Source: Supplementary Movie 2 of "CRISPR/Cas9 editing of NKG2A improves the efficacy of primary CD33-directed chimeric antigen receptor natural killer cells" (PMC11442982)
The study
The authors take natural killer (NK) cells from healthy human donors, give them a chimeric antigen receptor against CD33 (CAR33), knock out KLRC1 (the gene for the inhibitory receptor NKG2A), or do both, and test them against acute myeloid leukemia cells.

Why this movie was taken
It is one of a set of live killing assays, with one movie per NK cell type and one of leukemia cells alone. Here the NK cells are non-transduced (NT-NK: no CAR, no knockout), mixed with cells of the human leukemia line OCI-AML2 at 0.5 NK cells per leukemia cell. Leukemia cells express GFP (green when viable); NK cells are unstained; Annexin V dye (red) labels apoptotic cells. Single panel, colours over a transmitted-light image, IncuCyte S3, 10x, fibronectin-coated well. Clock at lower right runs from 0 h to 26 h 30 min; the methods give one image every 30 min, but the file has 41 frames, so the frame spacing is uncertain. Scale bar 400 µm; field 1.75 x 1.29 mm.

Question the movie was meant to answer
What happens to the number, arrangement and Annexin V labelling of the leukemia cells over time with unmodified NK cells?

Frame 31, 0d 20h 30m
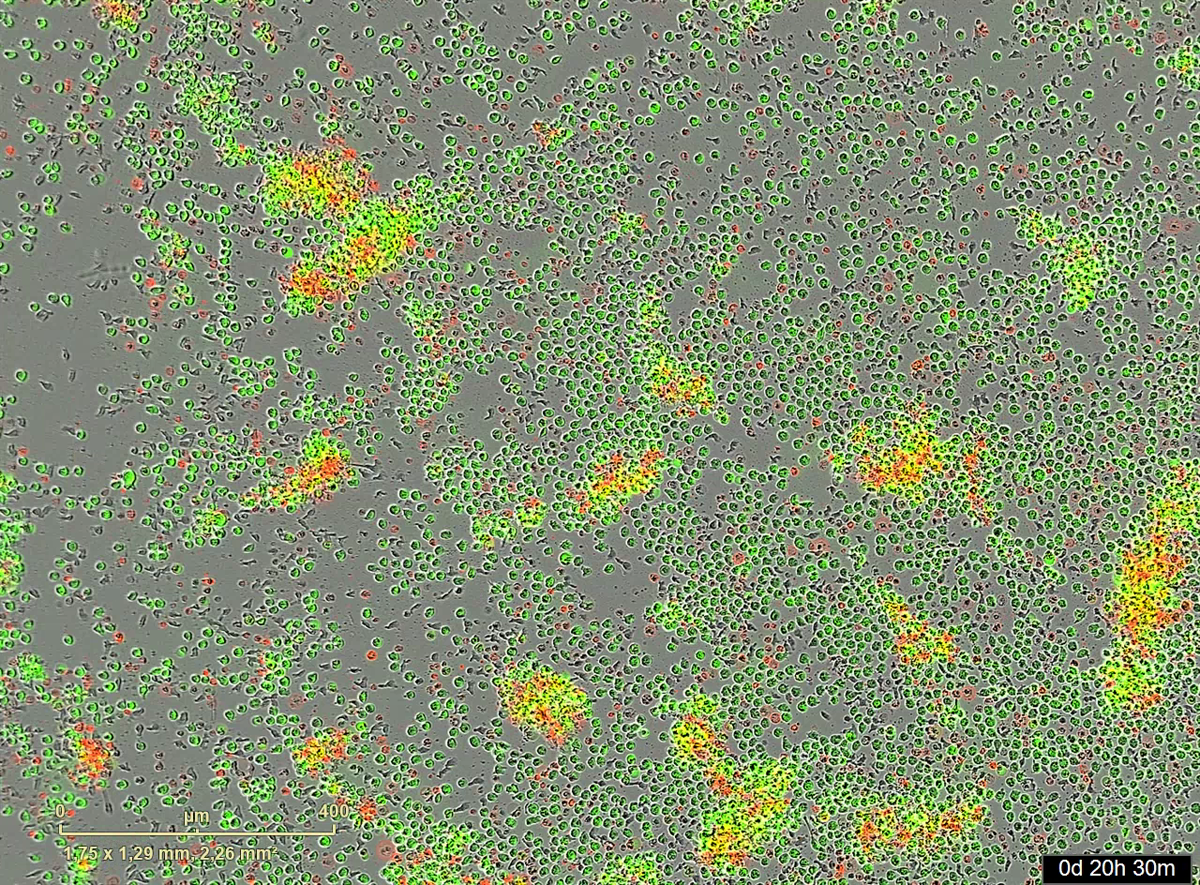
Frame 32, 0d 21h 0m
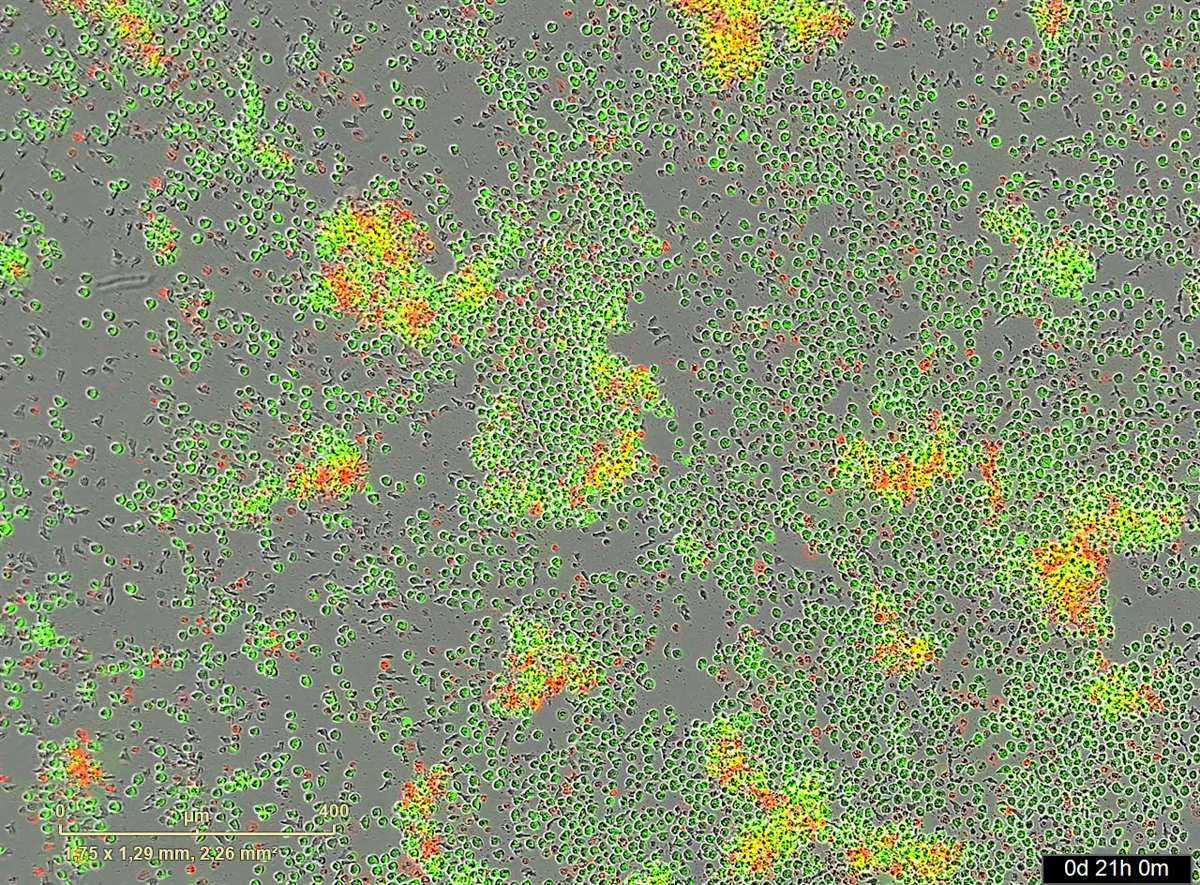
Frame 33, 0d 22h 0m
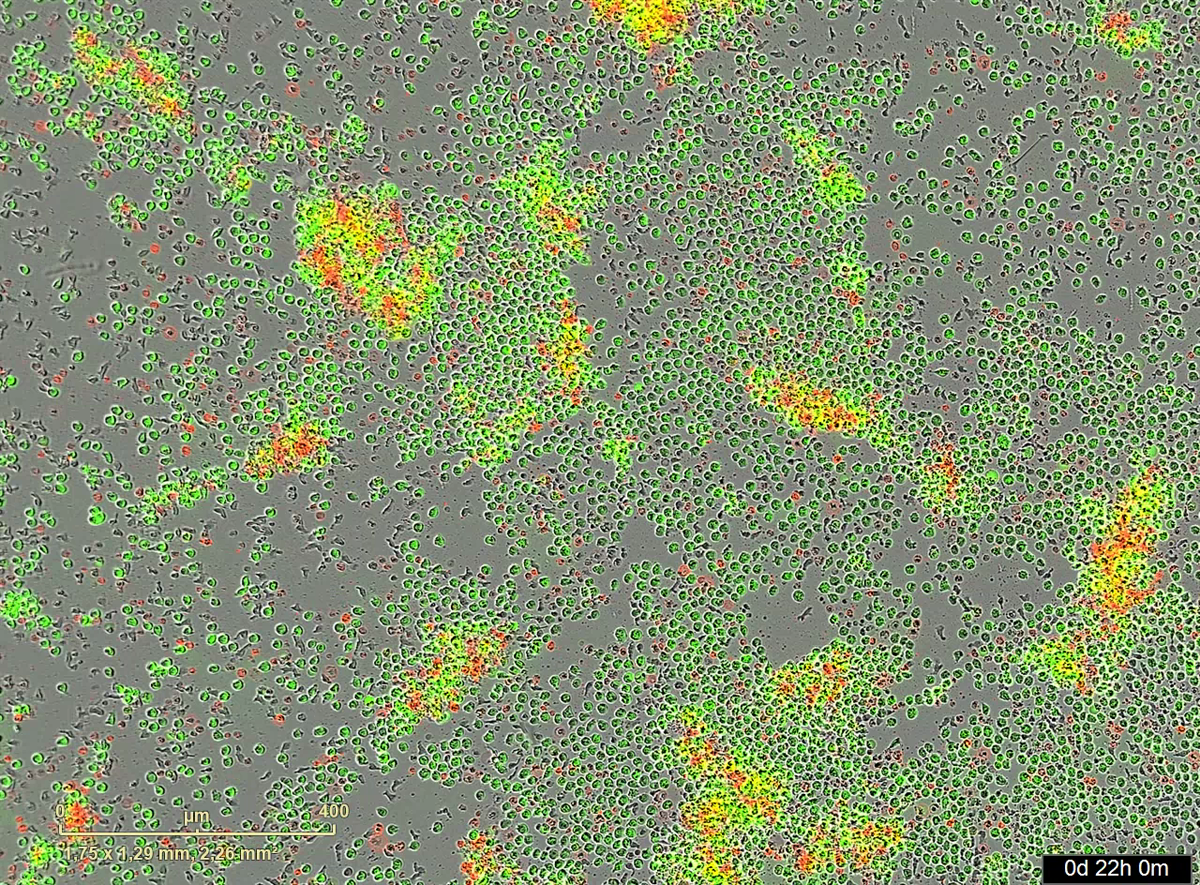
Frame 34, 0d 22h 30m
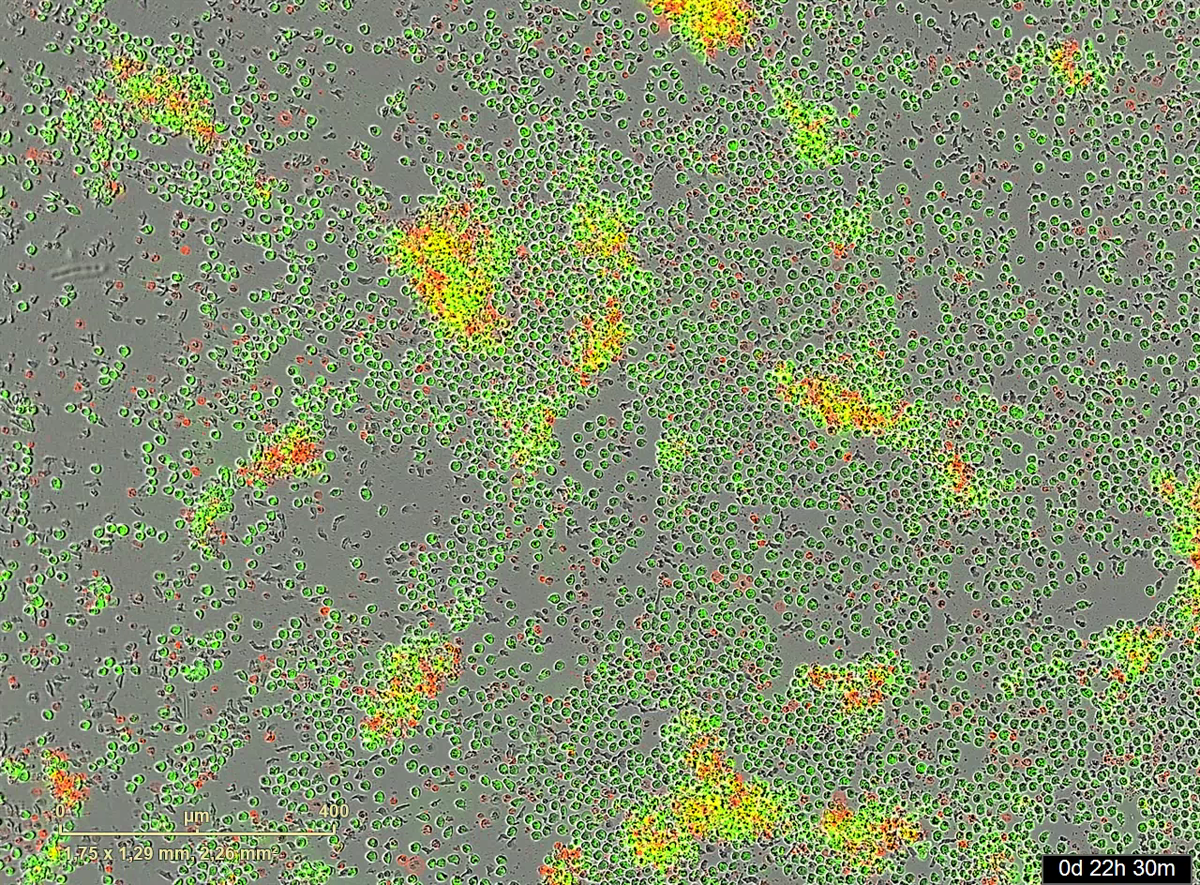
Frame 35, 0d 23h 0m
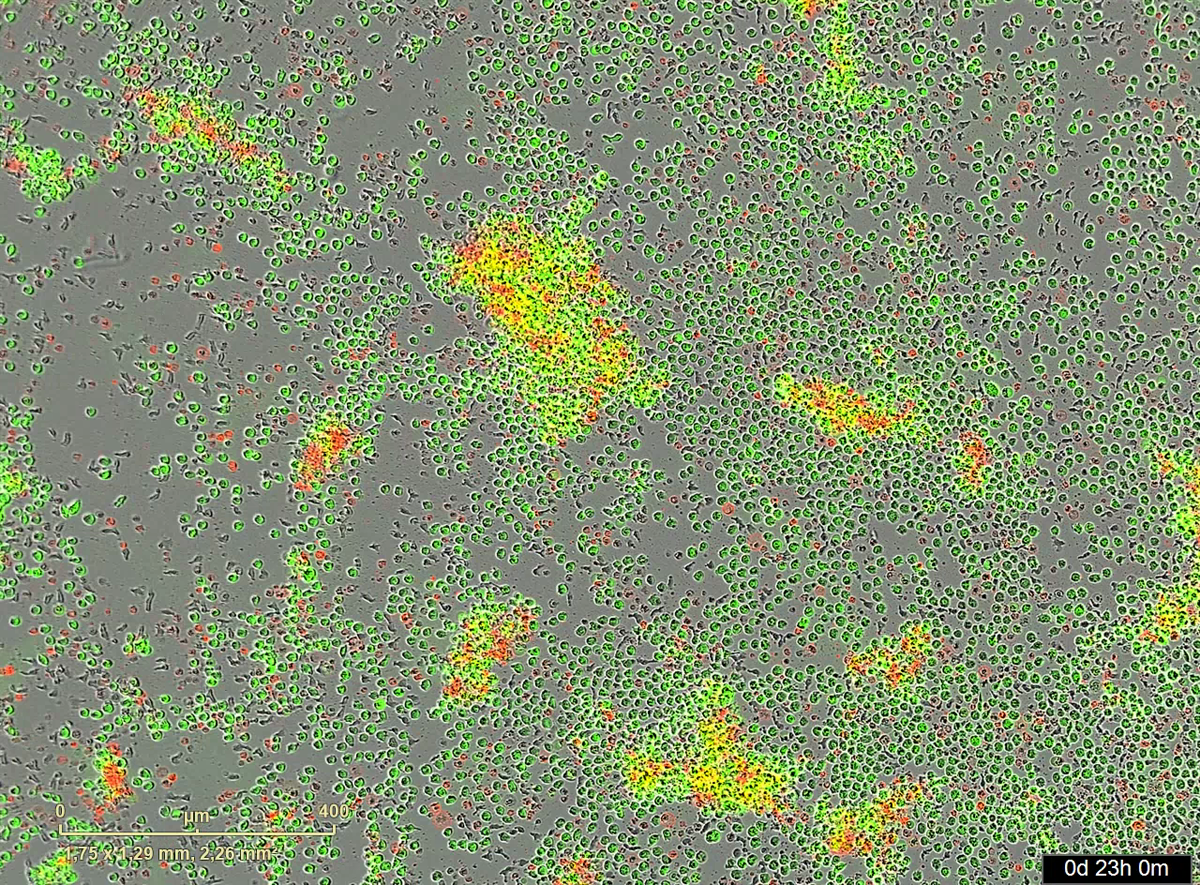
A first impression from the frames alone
Opposed aggregate movements may form a reversing, field-scale circulation rather than many independent pulls. Seen: between about 20.5 and 22 h the upper-left aggregates move toward the centre while several lower ones move the other way. From about 24 to 26.5 h the upper strand moves up and left, the central mass and a lower core move right or down-right, and the left-central core between them rotates through roughly a right angle. A body turning between opposed paths is what shear in a connected layer produces. Inference: NK-driven crawling may make the leukemia carpet and cores behave as an active two-dimensional fluid with vortices that can reverse, so opposite directions alone do not prove independent pulls. They also do not exclude slow convective swirls in the medium. The notes treat opposed motion as evidence against a current, which holds for uniform flow but not for a vortex.

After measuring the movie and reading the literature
Leukemia clumps move opposite ways without circulating
With natural killer cells present, clumps of leukemia cells creep around the dish in different directions and swing about, but once large camera-position jumps are removed, none of the four wells with killer cells shows more field-wide rotation than chance, although small or short-lived swirls cannot be ruled out.

The first reader saw leukemia clumps moving in opposite directions late in co-culture with unmodified NK cells, and proposed that the layer circulates like an active fluid whose vortices reverse.

The opposed motion is partly real, but the raw movie confuses it because the field of view jumps. In leukemia-alone, cells and specks shift together in 13 of 13 intervals, by up to about 85 µm, leaving about 3 µm of relative motion. NT-NK has similar jumps, recovered from plate specks and mostly checked by two-frame closure, with a few weak pairs. After correction, from 24 to 26.5 h a strand goes 362 µm left and 105 µm up while the central mass goes 257 µm right and 350 µm down. Between 20.5 and 22 h only one of two lower cores opposes the upper-left mass. The left-central core swings about 83 degrees, then back within 30 min while shortening: bending more than steady turning.

Field-scale circulation is not supported. Rotation explains 8-13% of aggregate velocity variance, no more than shuffling gives, and exceeds chance in 0 of 4 NK movies. The test detects synthetic field-size vortices even at a quarter of the variance, is weaker for 900 µm vortices, and is blind at 500 µm. One of seven tracked clumps stays nearly still while neighbours travel hundreds of micrometres.

Several measurements pull the other way. The last four hand-track intervals share one rotation sign, though automatic tracks alternate. Neighbours are slightly correlated, an excess not significant once mean motion is removed; distant pairs are then borderline. Shared translation is larger in NT-NK than expected by chance, perhaps residual jump. Local coupling or small swirls therefore remain open.

No coherent sheet is detectable in NT-NK: the cell pattern persists in leukemia-alone (0.344) but not with NK cells (0.009), and nearby searching finds few matches. In the other three NK movies 19-42% of windows match at an offset, near the search limit, so the sheet is less firmly excluded there. The leukemia-alone well argues against convection but is one well, not density matched.

The best reading is that clumps wander, bend and fuse independently or under short-range pulls. That NK cells supply the force is inferred: they are unstained and nothing was inhibited. Labelled NK cells, beads and 2-5 min frames would decide.

The paper shows apoptotic clusters as stills, not their motion. Unaligned wandering, rotating, merging clusters are known in active colloids. The useful outcomes are no support for field-scale circulation, and a warning that these movies need registration before motion is read.

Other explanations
1. Field-scale circulation with reversals (about 6%). For: two neighbouring aggregates on opposed paths; same rotation sign in the last 4 hand-track intervals. Against: rotation at chance in 4 of 4 NK movies with good power, alternating sign in automatic tracks, a nearly still core, no trackable sheet in NT-NK.
2. Swirls of 500 um or less, or shorter than 30 min (about 14%). For: weak neighbour correlation, swinging core, the strand and mass passing each other. Against: nothing decisive; the test has no power there.
3. Convection in the medium (about 2%). Against: in leukemia-alone, 13 of 13 intervals are whole-field jumps with ~3 um residual, 95-100% of matched windows within 6.5 um. It is one well, initially sparser.
4. Stage jumps alone make the opposition (about 3%). They certainly add to raw displacements, but a rigid jump cannot move two aggregates oppositely, and opposition survives registration.
5. Attraction and merging (may coexist with the best explanation): the upper-left mass fuses with its right-hand arm near 23 h (1 event); not tested statistically.

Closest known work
Nearest opened: PMC5814572, active-colloid clusters translate, rotate, collide, break and merge, explained by randomly oriented members; same kind of unaligned cluster motion, but non-living and with far better time resolution. What is left as new is only the setting: NK-leukemia aggregates, with measured speeds and the leukemia-alone contrast. PMC7669268 (opened): cytotoxic T cells swarm toward tumouroids by CCL3/CCL4; killer lymphocytes converge, but on fixed tumour masses in 3D collagen. PMC11200953 (opened): single NK-cell tracking; no moving target aggregates in the passages read. PMC11442982 (source, opened): same clusters, motion not analysed. Abstract only: PMC8759663 (migrating, merging bacterial aggregates); PMC11929451 (vortex reversal in confined bacteria); PMC5225448 (NK clusters and IL-2).

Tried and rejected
Full-resolution block matching gave no output; half-size images used instead. Fine-texture velocimetry in NT-NK returned noise-level matches, so it gives no velocity field. Whole-image cell correlation for registration failed in NT-NK (z about 4); plate specks worked for most pairs. Poorly registered intervals were dropped from automatic tracks, not from hand tracks; some jumps in Movie 3 may still be wrong. A 300-450 um hand-track correlation (0.17, p 0.021) was not accepted: one of four bins, with -0.16 below 300 um. Not run: rotation in frames 36-41 alone, hand tracks without the weak pair 35-36, a density-matched comparison with leukemia-alone, and a null for mean translation.

